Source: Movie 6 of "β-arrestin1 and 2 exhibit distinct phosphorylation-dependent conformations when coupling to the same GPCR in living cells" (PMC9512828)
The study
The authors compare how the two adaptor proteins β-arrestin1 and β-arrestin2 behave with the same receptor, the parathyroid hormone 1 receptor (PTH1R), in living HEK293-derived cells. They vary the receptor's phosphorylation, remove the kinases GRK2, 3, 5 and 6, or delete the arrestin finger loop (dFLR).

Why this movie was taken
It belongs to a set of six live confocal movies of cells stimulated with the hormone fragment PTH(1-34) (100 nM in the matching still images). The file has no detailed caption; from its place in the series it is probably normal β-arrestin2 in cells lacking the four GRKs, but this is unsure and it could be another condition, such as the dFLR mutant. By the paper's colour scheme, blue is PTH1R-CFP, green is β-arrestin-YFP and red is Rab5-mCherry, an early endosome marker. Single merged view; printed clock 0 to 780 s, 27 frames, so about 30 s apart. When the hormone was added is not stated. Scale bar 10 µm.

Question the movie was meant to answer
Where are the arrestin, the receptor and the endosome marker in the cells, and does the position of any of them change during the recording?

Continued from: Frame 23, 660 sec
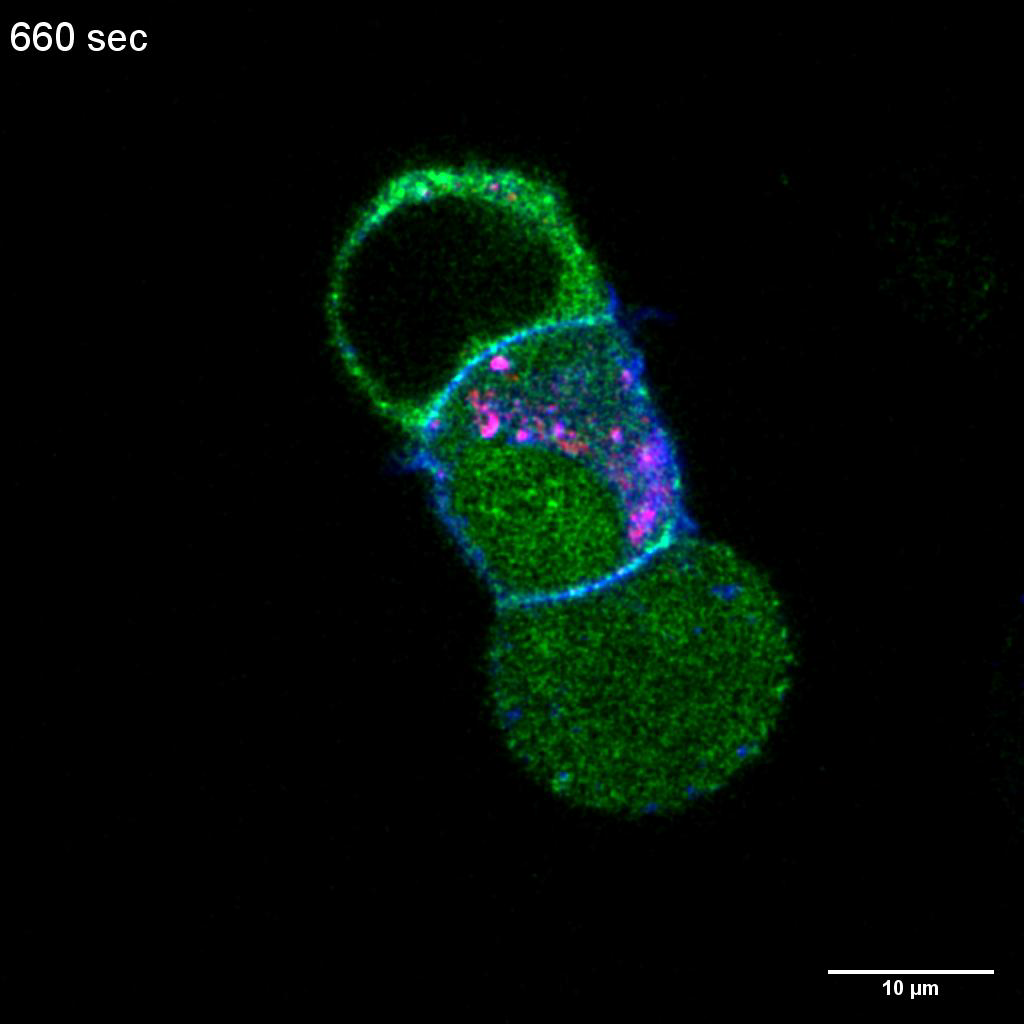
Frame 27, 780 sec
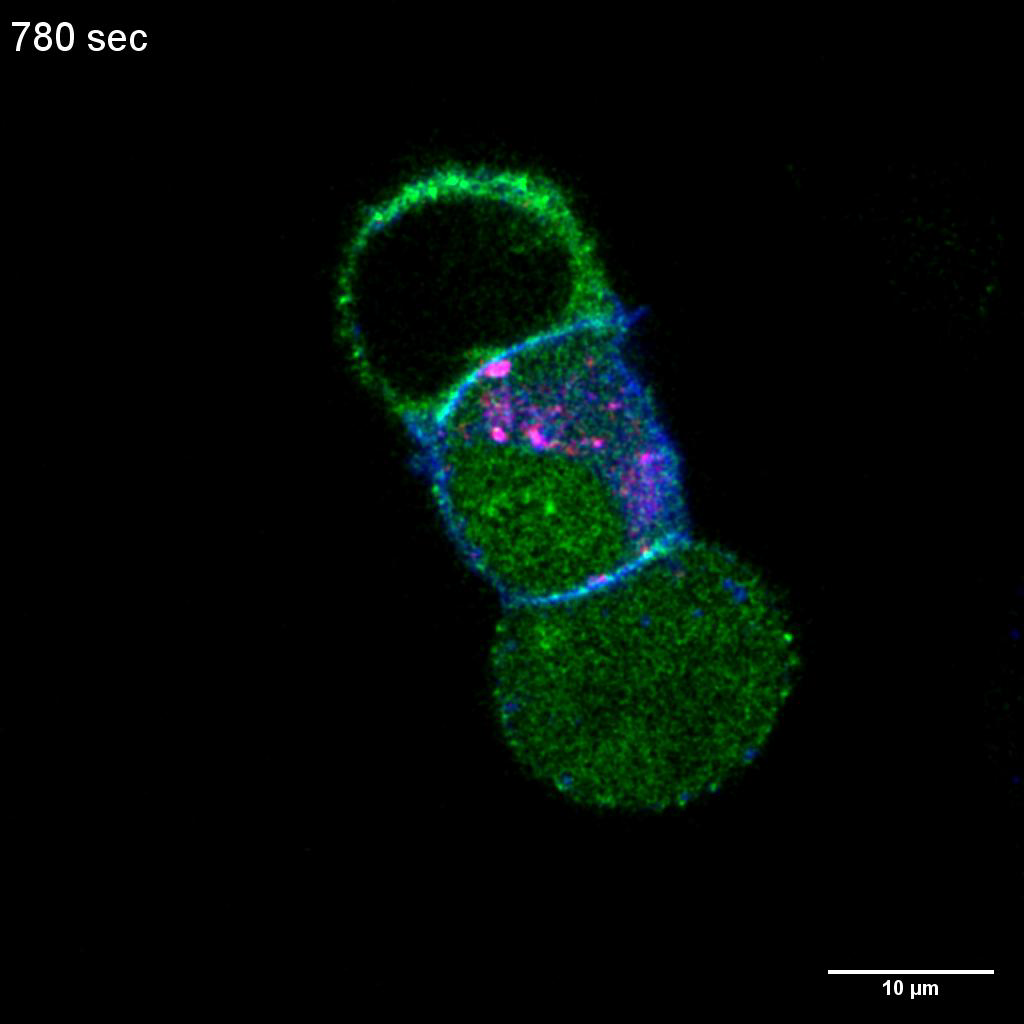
The middle cell is redistributing its early endosomes, and some now sit against the plasma membrane. The large Rab5-receptor endosome near the upper contact, which had drifted inward earlier, moves back and meets the contact by 720 seconds, briefly trailing a thin Rab5-positive strand, then flattens along it. Another brightens at the lower contact by 750 and elongates there, where smaller Rab5 spots have come and gone since the start. Both could be peripheral endosomes being tethered, receiving new receptor or preparing to recycle it; position alone cannot give the direction of traffic. The hook breaks into spots near the nucleus, and the main cluster's bright Rab5 end fades after 690, leaving a looser, receptor-rich area, through dispersal, Rab5 loss or defocus.

Arrestin still joins none of these endosomes clearly. It stays with PTH1R at both contacts, while the free-edge patch lasts to 750 and thins again by 780. The nuclear foci sharpen by 720-750 and remain at 780.

The upper cell's arrestin-poor space now fills nearly its whole section, about 160 square micrometres against 110 at the start, while its Rab5 pool has gone, as expected if the section has moved to a level filled by a nucleus.

Overall, arrestin reaches surface receptor without visibly following it into Rab5 endosomes, whereas in two sibling movies arrestin brightens at receptor endosomes within minutes. This fits, without proving, a weak complex without GRKs, where only slight membrane translocation of β-arrestin2 is reported (PMC8795447).

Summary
Normally, hormone-activated PTH1R is phosphorylated by GRKs, binds β-arrestin, and enters Rab5-positive early endosomes through clathrin-coated pits. At 0 s, PTH1R lines the middle cell's membrane and also occupies a Rab5-rich cluster beside the nucleus, with single Rab5 endosomes along the contacts, while arrestin is mostly diffuse, including in that nucleus. From about 30 s arrestin gathers at receptor-bearing membrane, and by 180 s the overlap is widespread, with dots around the lowest cell's rim. The middle cell's cytosolic arrestin falls by about half within 300 s while its nuclear arrestin falls by only about a tenth, so the cytosolic pool supplies the membrane. From 210 to 420 s, separate Rab5-receptor endosomes enlarge near the upper contact and nucleus, through fusion of older vesicles, new uptake, or both; their number does not clearly rise. By 540 s, arrestin overlap is strongest at cell contacts and is weaker and patchy along the free edge. From 570 to 780 s, endosomes spread, some settle against the contacts, and the original cluster loosens and loses Rab5 signal, although focal drift contributes. Much receptor remains at the surface, and arrestin never clearly joins Rab5 endosomes. This fits a weak, surface-limited complex, as reported for PTH1R and β-arrestin2 without GRKs (PMC8795447), but cannot identify the condition.

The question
The movie answers this partly. Arrestin changes most clearly, from diffuse at 0 s to overlapping PTH1R at the membrane by 90-180 s, and it is still at both contacts at 780 s. PTH1R stays largely at the membrane and in Rab5-positive structures, with larger separate endosomes at 420, 540 and 780 s. Rab5 shifts from one main cluster with a few peripheral spots at 0 s to scattered and membrane-adjacent endosomes at 780 s. Arrestin does not visibly follow receptor into them, although weak arrestin signal could be hidden; in two sibling movies arrestin becomes obvious at receptor endosomes within minutes, so a strong association would have been seen. Whether the endosomal receptor came from the surface after stimulation is unresolved. The time of hormone addition is not stated, but every sibling movie also starts with diffuse arrestin, and the strong responders change within 30-60 s, so it was probably close to clock zero. The genotype is unconfirmed and no unstimulated control is identified, so the cause of the changes remains uncertain. One sibling shows no arrestin response, so the membrane recruitment is not simply an effect of imaging.

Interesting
1. The middle cell's nucleus keeps its arrestin while the cytosol is depleted, and it shows several arrestin foci by 540 s, sharp again at 780 s. A single focus elsewhere in this nucleus was already visible during the first three minutes. The foci could be condensates or arrestin at nuclear bodies, either pre-existing or signal-dependent. Confidence is moderate that foci are present, low on cause, since the nucleus changes in section. Z-stacks with nuclear-body markers, with and without PTH, and photobleaching of the nuclear pool would test this.

2. The upper cell's arrestin-poor space grows from about 110 to 160 square micrometres in section, leaving a thin cytoplasmic rim. It is probably a nucleus that excludes arrestin, as two sibling movies show, with the section moving to a wider level, because the cell's Rab5 pool disappears from view at the same time; a swelling vacuole is less likely. Confidence is high for the apparent enlargement, moderate for the identity. DNA and lysosomal dyes, plus volume imaging, would distinguish these.

3. Arrestin-receptor dots on the lowest cell's rim can be followed for several minutes as they slide together around it, while receptor-rich spikes on the middle cell carry little arrestin. The dots may be stable clusters or stalled pits, and the spikes places where receptor is inactive or inaccessible. Confidence is high that some dots are long-lived, low on the cause. A clathrin marker, a neutral membrane marker and an arrestin-PTH1R FRET measurement would test this.

